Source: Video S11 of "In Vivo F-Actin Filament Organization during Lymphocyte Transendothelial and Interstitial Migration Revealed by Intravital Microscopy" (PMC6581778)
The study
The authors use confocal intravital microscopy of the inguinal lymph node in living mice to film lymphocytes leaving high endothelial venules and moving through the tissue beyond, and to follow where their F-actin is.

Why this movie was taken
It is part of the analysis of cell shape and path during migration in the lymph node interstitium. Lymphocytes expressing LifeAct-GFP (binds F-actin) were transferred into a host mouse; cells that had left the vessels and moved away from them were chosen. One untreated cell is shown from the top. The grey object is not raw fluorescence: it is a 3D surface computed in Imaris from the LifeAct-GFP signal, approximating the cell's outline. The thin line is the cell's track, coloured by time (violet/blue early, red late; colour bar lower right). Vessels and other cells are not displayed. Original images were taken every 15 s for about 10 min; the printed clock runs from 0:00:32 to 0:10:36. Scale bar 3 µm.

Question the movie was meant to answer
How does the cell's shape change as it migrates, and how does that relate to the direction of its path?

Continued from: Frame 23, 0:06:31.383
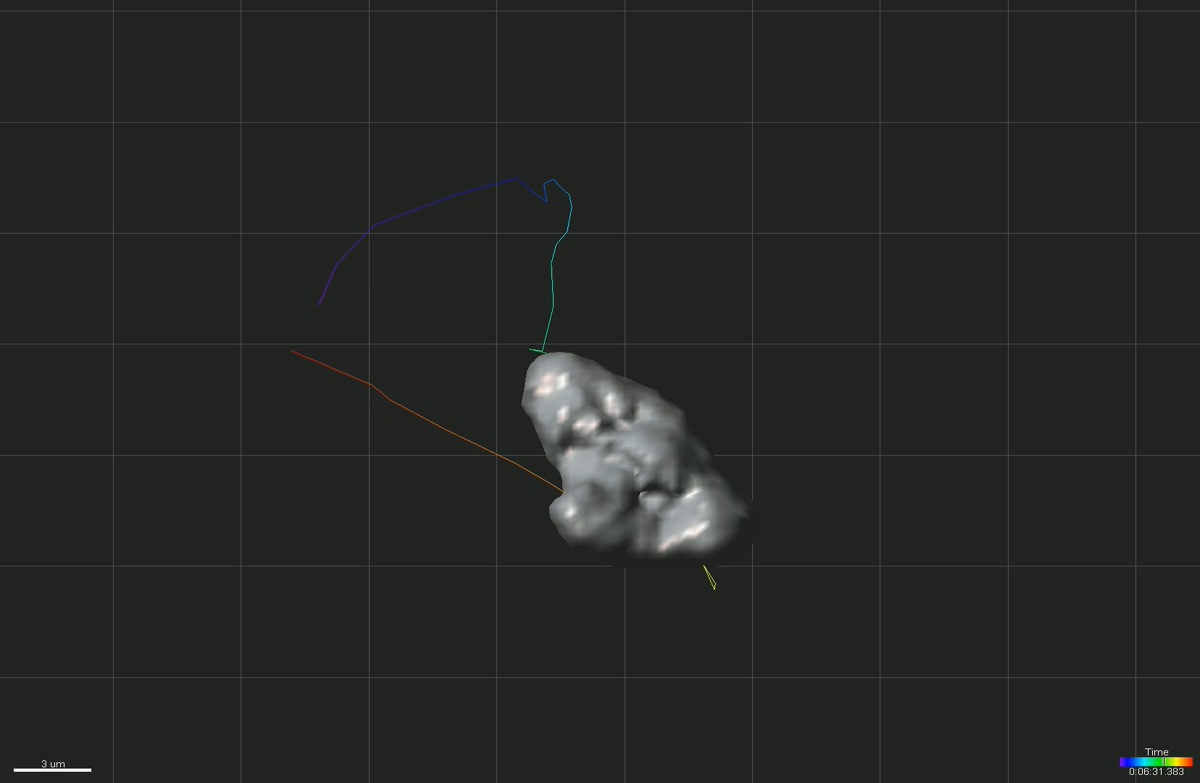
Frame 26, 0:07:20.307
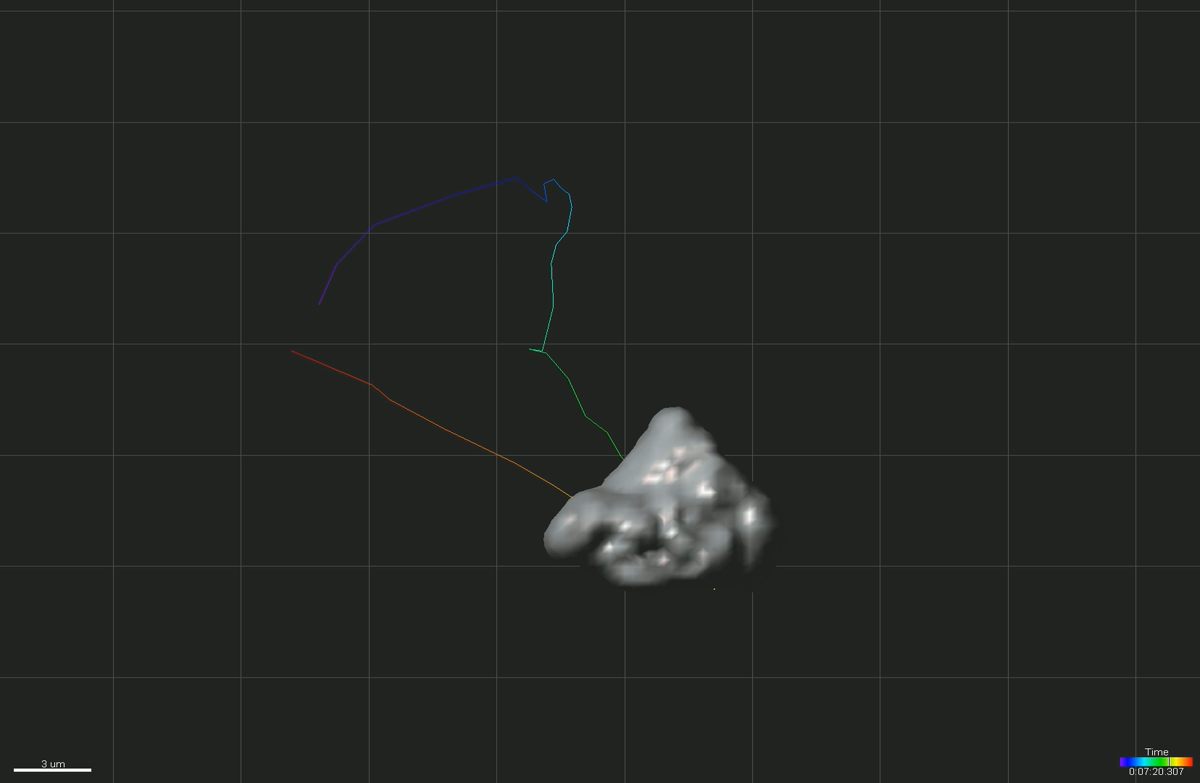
The lymphocyte is drawing in its old rear while two diverging fronts compete, so it advances without choosing a heading. First, the outward tip thrusts about 1.5 µm further to the side and the groove between it and the flank lobe deepens. Within the next 16 s that tip pulls back by roughly 1 µm, the groove partly fills and the flank lobe broadens, and the cell body almost stops.

In the last 16 s the rear collapses forward by nearly 3 µm and narrows to a blunt point. The cell ends roughly triangular, about 9 µm across its front, with a finger-like arm toward the return path and a wide mass on the outward side. Rear contraction probably pushes contents into both sides. The persistent arm makes a rival front more plausible, though it might merely be trailing in a side gap. Because the cell body still moves outward, at about 3 µm/min overall, the reversal has not begun. The groove does not cut through the shaded front edge, so it gives only weak support to splitting around an unseen obstacle.

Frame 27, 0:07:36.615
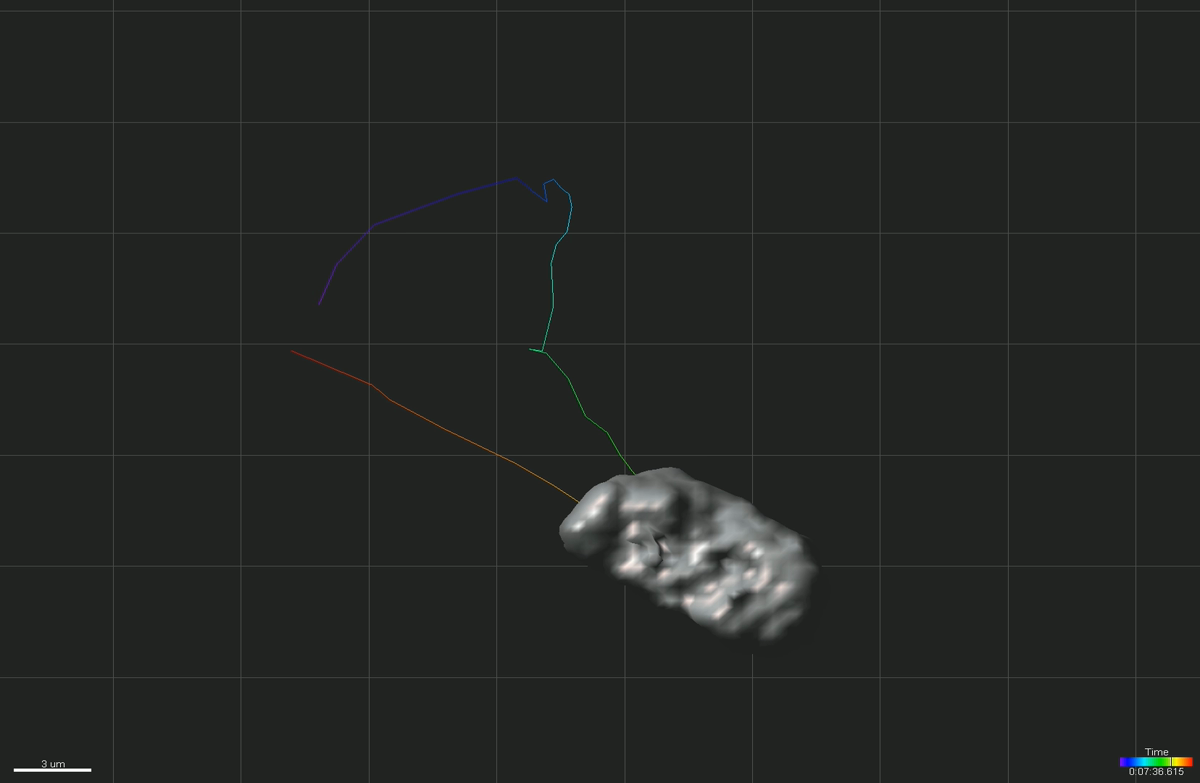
The lymphocyte has absorbed its old rear and become a two-ended cell, and for now the outward end is winning. The rear point sinks in by a little over 2 µm in 16 s, while the outward mass pushes out by about 2.5 µm. The groove between the fronts has largely filled, and the triangle becomes an elongated body about 11 µm long and 5 µm wide. The cell body moves about 2 µm, roughly 7 µm/min, faster than in the preceding minute and still outward.

The arm toward the return path shortens slightly, by about 0.5 µm, but persists as a rounded knob. It may now be a trailing end, or a rival front held in reserve. Contraction of the old rear probably drove its contents mainly into the outward end. The cell's long axis now lies close to the line of the return path, so it could reverse by swapping its ends rather than turning its body, but no swap is visible yet.

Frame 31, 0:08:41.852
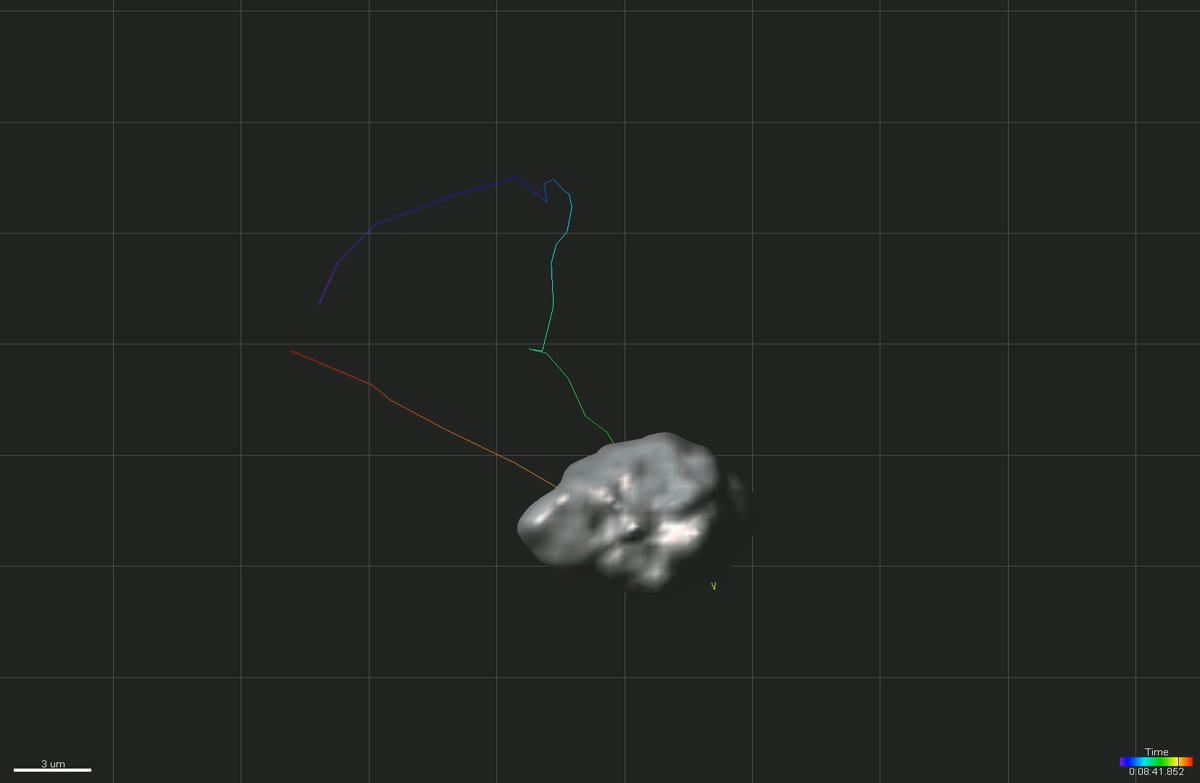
The lymphocyte has reversed by swapping its ends, as the last note thought possible: the former trailing knob now leads and the old outward front has become the rear. The outward end first gains about 1 µm but narrows into a tail, while the knob end draws in by nearly 2 µm and broadens. A third lobe on the opposite flank from the outward track stays for about 30 s before being absorbed, so the outward end's lead was brief. The cell body then stands still for one 16 s interval before the direction flips.

The knob end swells into a rounded head and advances about 1 µm while the tail tip stays put, stretching the cell to nearly 12 µm. In the last 16 s the tail collapses by more than 5 µm as the front gains about 2 µm and points along the return path. In that step the cell body moves about 3 µm, near its early running speed.

Contractile myosin probably shifted to the old outward end, driving contents back, while actin growth built the new front. Whether a chemokine cue or an unseen obstacle triggered this cannot be seen.

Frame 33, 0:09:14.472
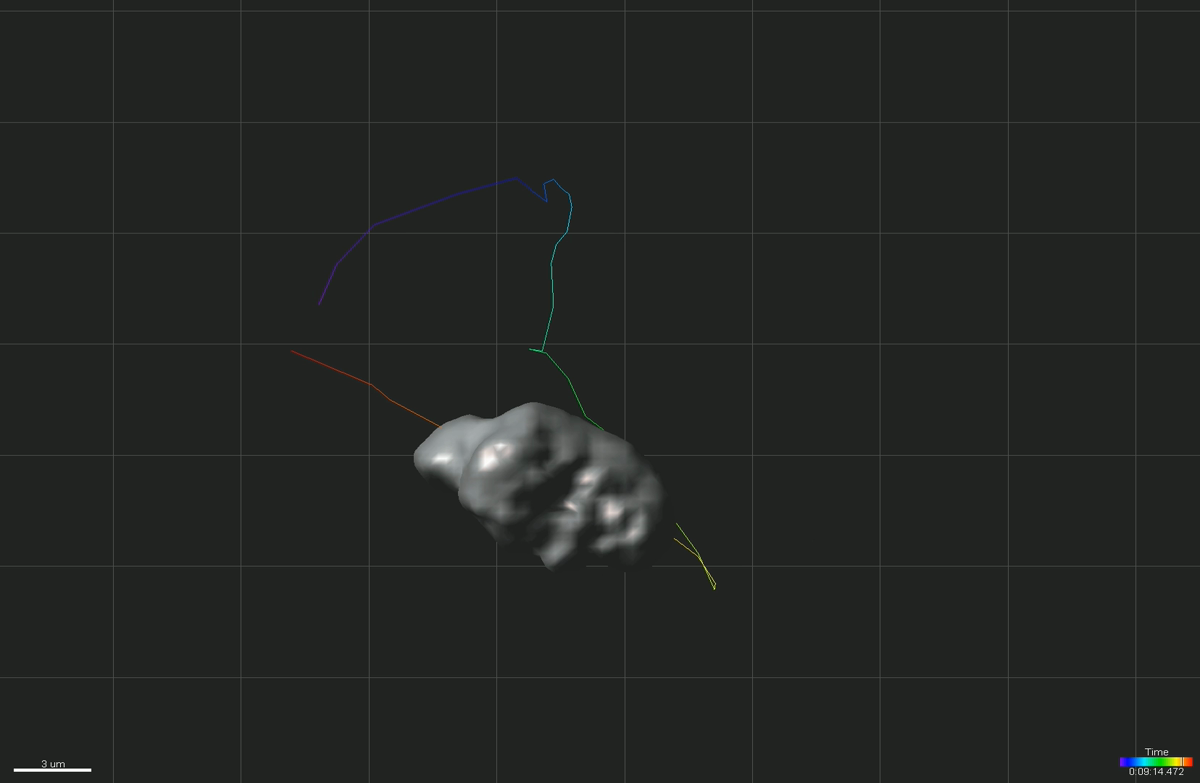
The lymphocyte has settled into its reversed polarity and is crawling back along the return path. Over the first 16 s its pointed front swells into a broad, blunt head and gains about 2 µm while the rear draws in by a similar amount, keeping the cell compact at about 9 µm. In the next 16 s a lobe roughly 2 µm wide pushes a further 2–3 µm ahead from the head, on the side nearest the path. The rear follows by only about 1 µm, so the cell lengthens to nearly 11 µm.

The cell body moves at roughly 7 µm/min, and its long axis now lies close to its path. Rear contraction probably fills the head first, then local actin growth extends a narrower leading lobe that corrects the heading; an unseen narrow opening could also shape the lobe. The deep hollow that briefly separates head from rear mostly fills and never narrows the outline, so an F-actin-poor patch is likelier than a constriction.

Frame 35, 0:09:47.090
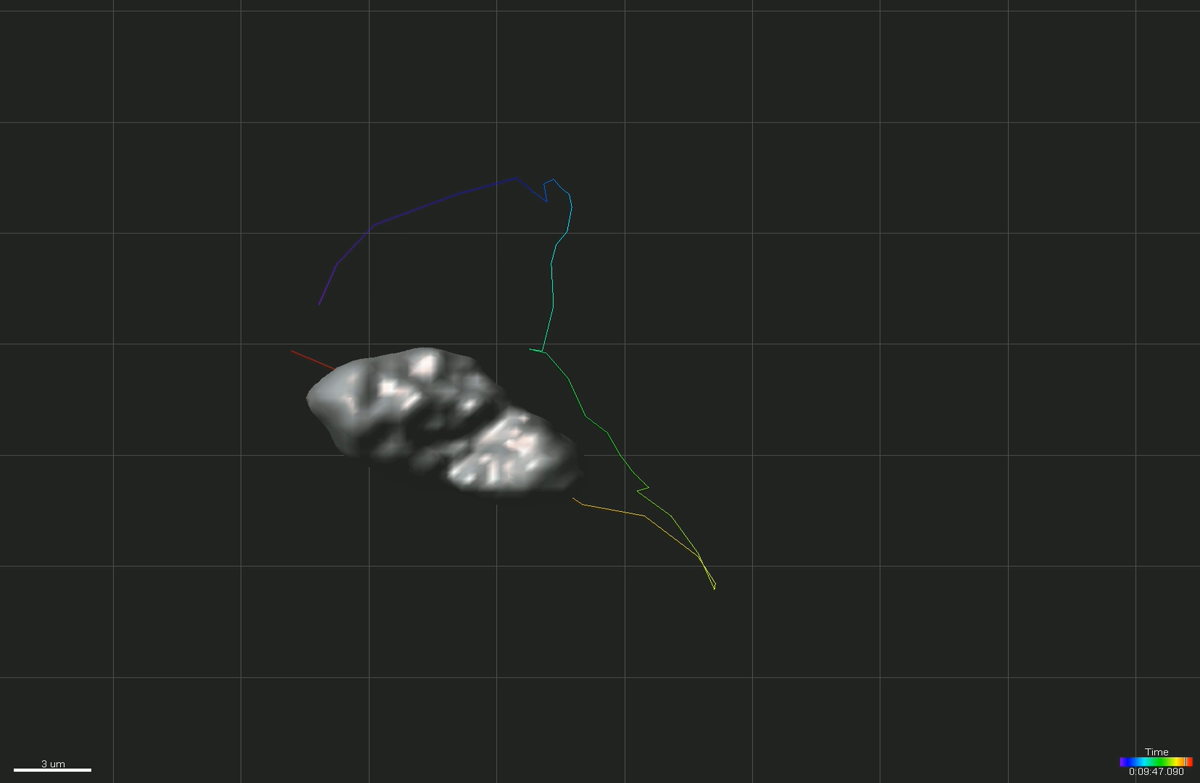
The lymphocyte has returned to a fast, directed run along the return path, now with front and rear well coupled. In the first 16 s, the narrow leading lobe fills out into a blunt front nearly as wide as the body and gains a little over 2 µm, while the rear follows by only about 1 µm. This stretches the cell to nearly 12 µm and slims it to about 5 µm wide. In the next 16 s, the front moves about 2.5 µm and the rear 3 µm, so the cell travels with little change in length and its front tapers.

The cell body averages roughly 9 µm/min, and the later step comes close to the early run. Elongation again accompanies a straight course, whereas the stall went with compaction. Probably actin growth first extends the front, then rear contraction catches up. One lobe leads and no rival persists, suggesting stable polarity. An oblique groove behind the head may be a contractile constriction, squeezing by neighbours, or an F-actin-poor patch.

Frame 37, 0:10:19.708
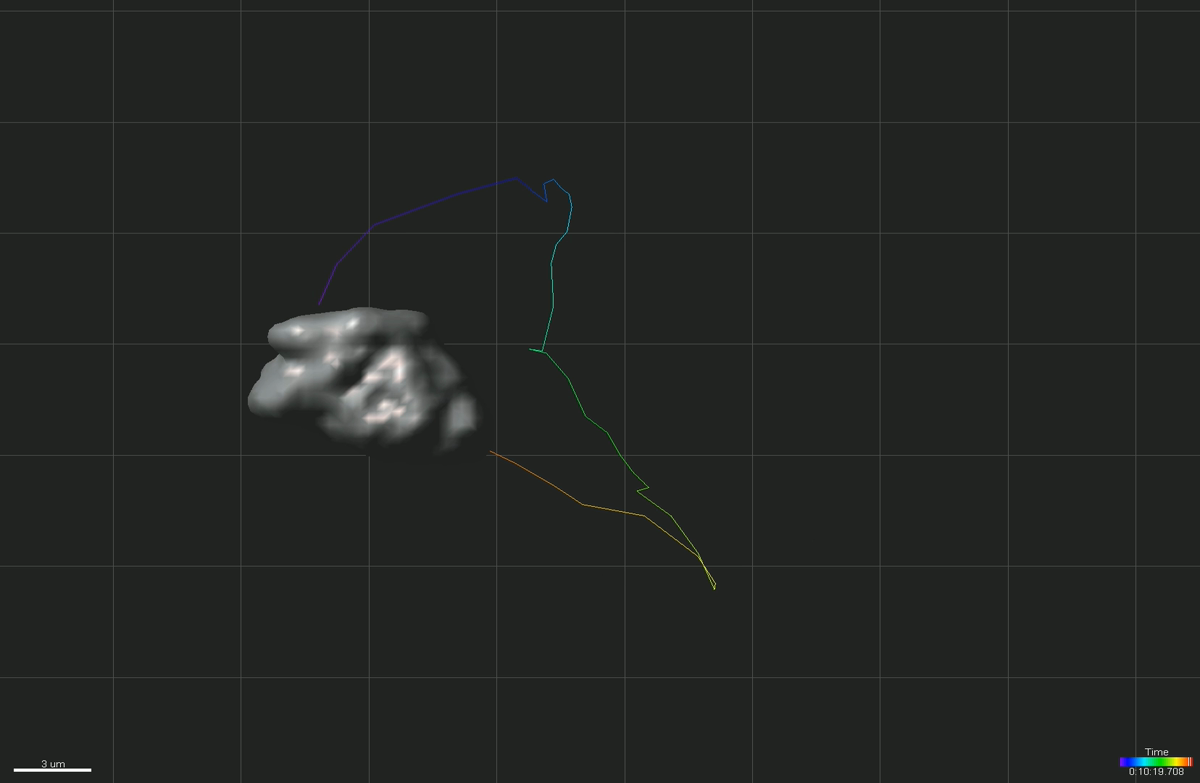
The lymphocyte first pulls in its rear, then slows as its front divides, so its fast run falters without losing its direction. In the first 16 s the rear draws in by about 3 µm while the front gains less than 2 µm, compacting the cell from over 11 to about 10 µm. The cell body still moves at about 9 µm/min, and a bulge rises about 1.5 µm from the flank facing the starting area. Rear contraction probably pushed contents forward and sideways.

In the next 16 s the cell body slows to roughly 3 µm/min. The bulge becomes part of a long ridge whose tip extends about 2 µm forward, while the original leading lobe gains only about 0.5 µm. A notch now separates them. Actin growth may be competing between two sites, or the front may be straddling an unseen obstacle. The stable single front suggested earlier was brief, but the front-to-rear axis persists, as both lobes point forward.

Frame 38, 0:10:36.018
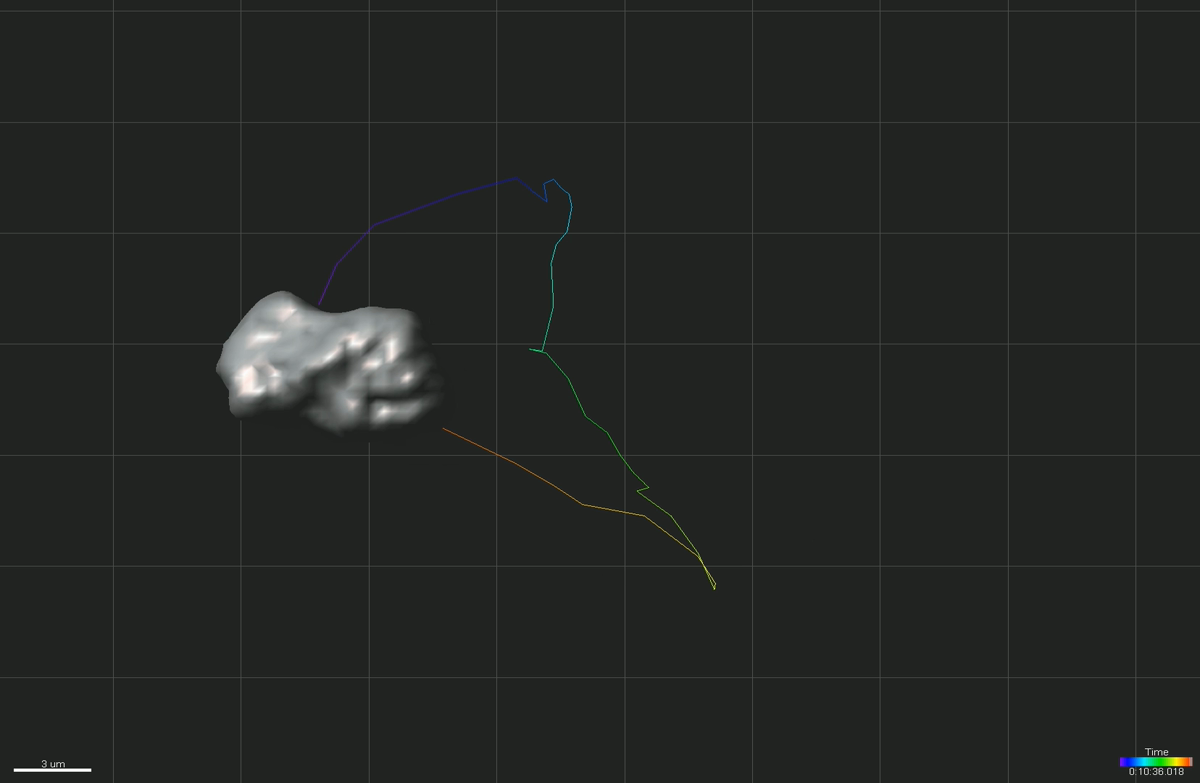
The lymphocyte has merged its two leading lobes into one broad head and kept moving. The notch between the lobes fills within 16 s. The lobe nearer the starting area gains about 1.5 µm and swells outward, while the other gains about 1 µm. Neither withdraws, which weakens the idea of rival fronts; actin growth probably widened both until they fused, tilting the front toward the starting side.

The rear follows by nearly 2 µm, so length stays between 9 and 10 µm and the cell body moves at roughly 6 µm/min. A shallow saddle behind the head could be a contractile waist or pressure from neighbours.

The cell body ends only about 6 µm from where it was in the first frame, after a path of about 46 µm seen from above. Across the movie, elongation mostly accompanied faster, straighter movement, while compaction and multiple lobes accompanied the long stall. The reversal is an exception, because the cell was elongated through much of it. This one cell cannot show whether shape directs the path or unseen tissue directs both.

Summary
This lymphocyte crawls in an amoeboid way. In other work, actin growth pushes the front out and myosin contracts the rear; here only the LifeAct-derived surface is seen, so both roles are inferred. The cell began elongated (about 11 × 5 µm) and ran at roughly 12, then 8 µm/min until 1:05. It then stalled at under 3 µm/min for three minutes, compacting and putting out several protrusions (1:05–4:04). The side facing its new path won gradually (3:15–4:04), and the old rear emptied into it (4:04–4:37). After a second pause of about 33 s it advanced outward at 3–5 µm/min, first stretching its front ahead of a rear that lagged.

From 6:31 its front formed two lobes. By 7:36 the cell was two-ended, and between then and 8:41 the trailing knob became the new front. It ran back at up to about 11 µm/min, elongated to nearly 12 µm by 9:30, slowed as its front divided near 10:19, and broadened by 10:36. Seen from above, its body travelled about 46 µm but ended only some 6 µm from where it was in the first frame.

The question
The movie answers it partly. The cell was generally more elongated when it moved faster (rank correlation about 0.66 over 37 steps, which are not independent). Elongation with a single front accompanied straight runs (0:32–0:48, 9:14–9:47), while compaction and several lobes accompanied the stall and first turn (1:05–4:04). The first new heading came from selecting a bulge on the side of the cell (3:15–4:37), and the reversal from swapping ends (7:36–8:41), not from swinging the whole body round. Shape did not predict direction reliably: many lobes were withdrawn, the cell was also elongated just before and during its reversal, and the divided front at 10:19 fused without a turn. One untreated cell, seen from above without its surroundings, cannot show whether shape steers the path or tissue shapes both.

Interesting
1. The cell reversed by exchanging front and rear, and the future front can be followed back to a flank lobe at 6:31, more than a minute before the outward movement stopped. It may keep a reserve front. I am confident of the swap, less so of the reserve. Imaging a myosin II or uropod marker with LifeAct in many cells would test whether contractility relocates first.

2. The rear came forward in bursts. Steps in which it retracted by 2 µm or more (for example at 4:20, 7:20, 8:41 and 10:03) all moved the cell body at over 5 µm/min, and the largest, over 5 µm at 8:41, followed the longest stretch of the new reversed cell. Rear contraction may therefore set the pace, but part of the link is geometric, because a moving rear shifts the body's centre. Faster imaging of myosin II, or inhibiting it, would test this.

3. The path nearly closed on itself. This could be local search, confinement or chance, and my confidence in any meaning is low. Movement in depth could also hide separation. Longer 3D tracks of many cells, compared with random-walk models and with CCR7-deficient cells, would test it.

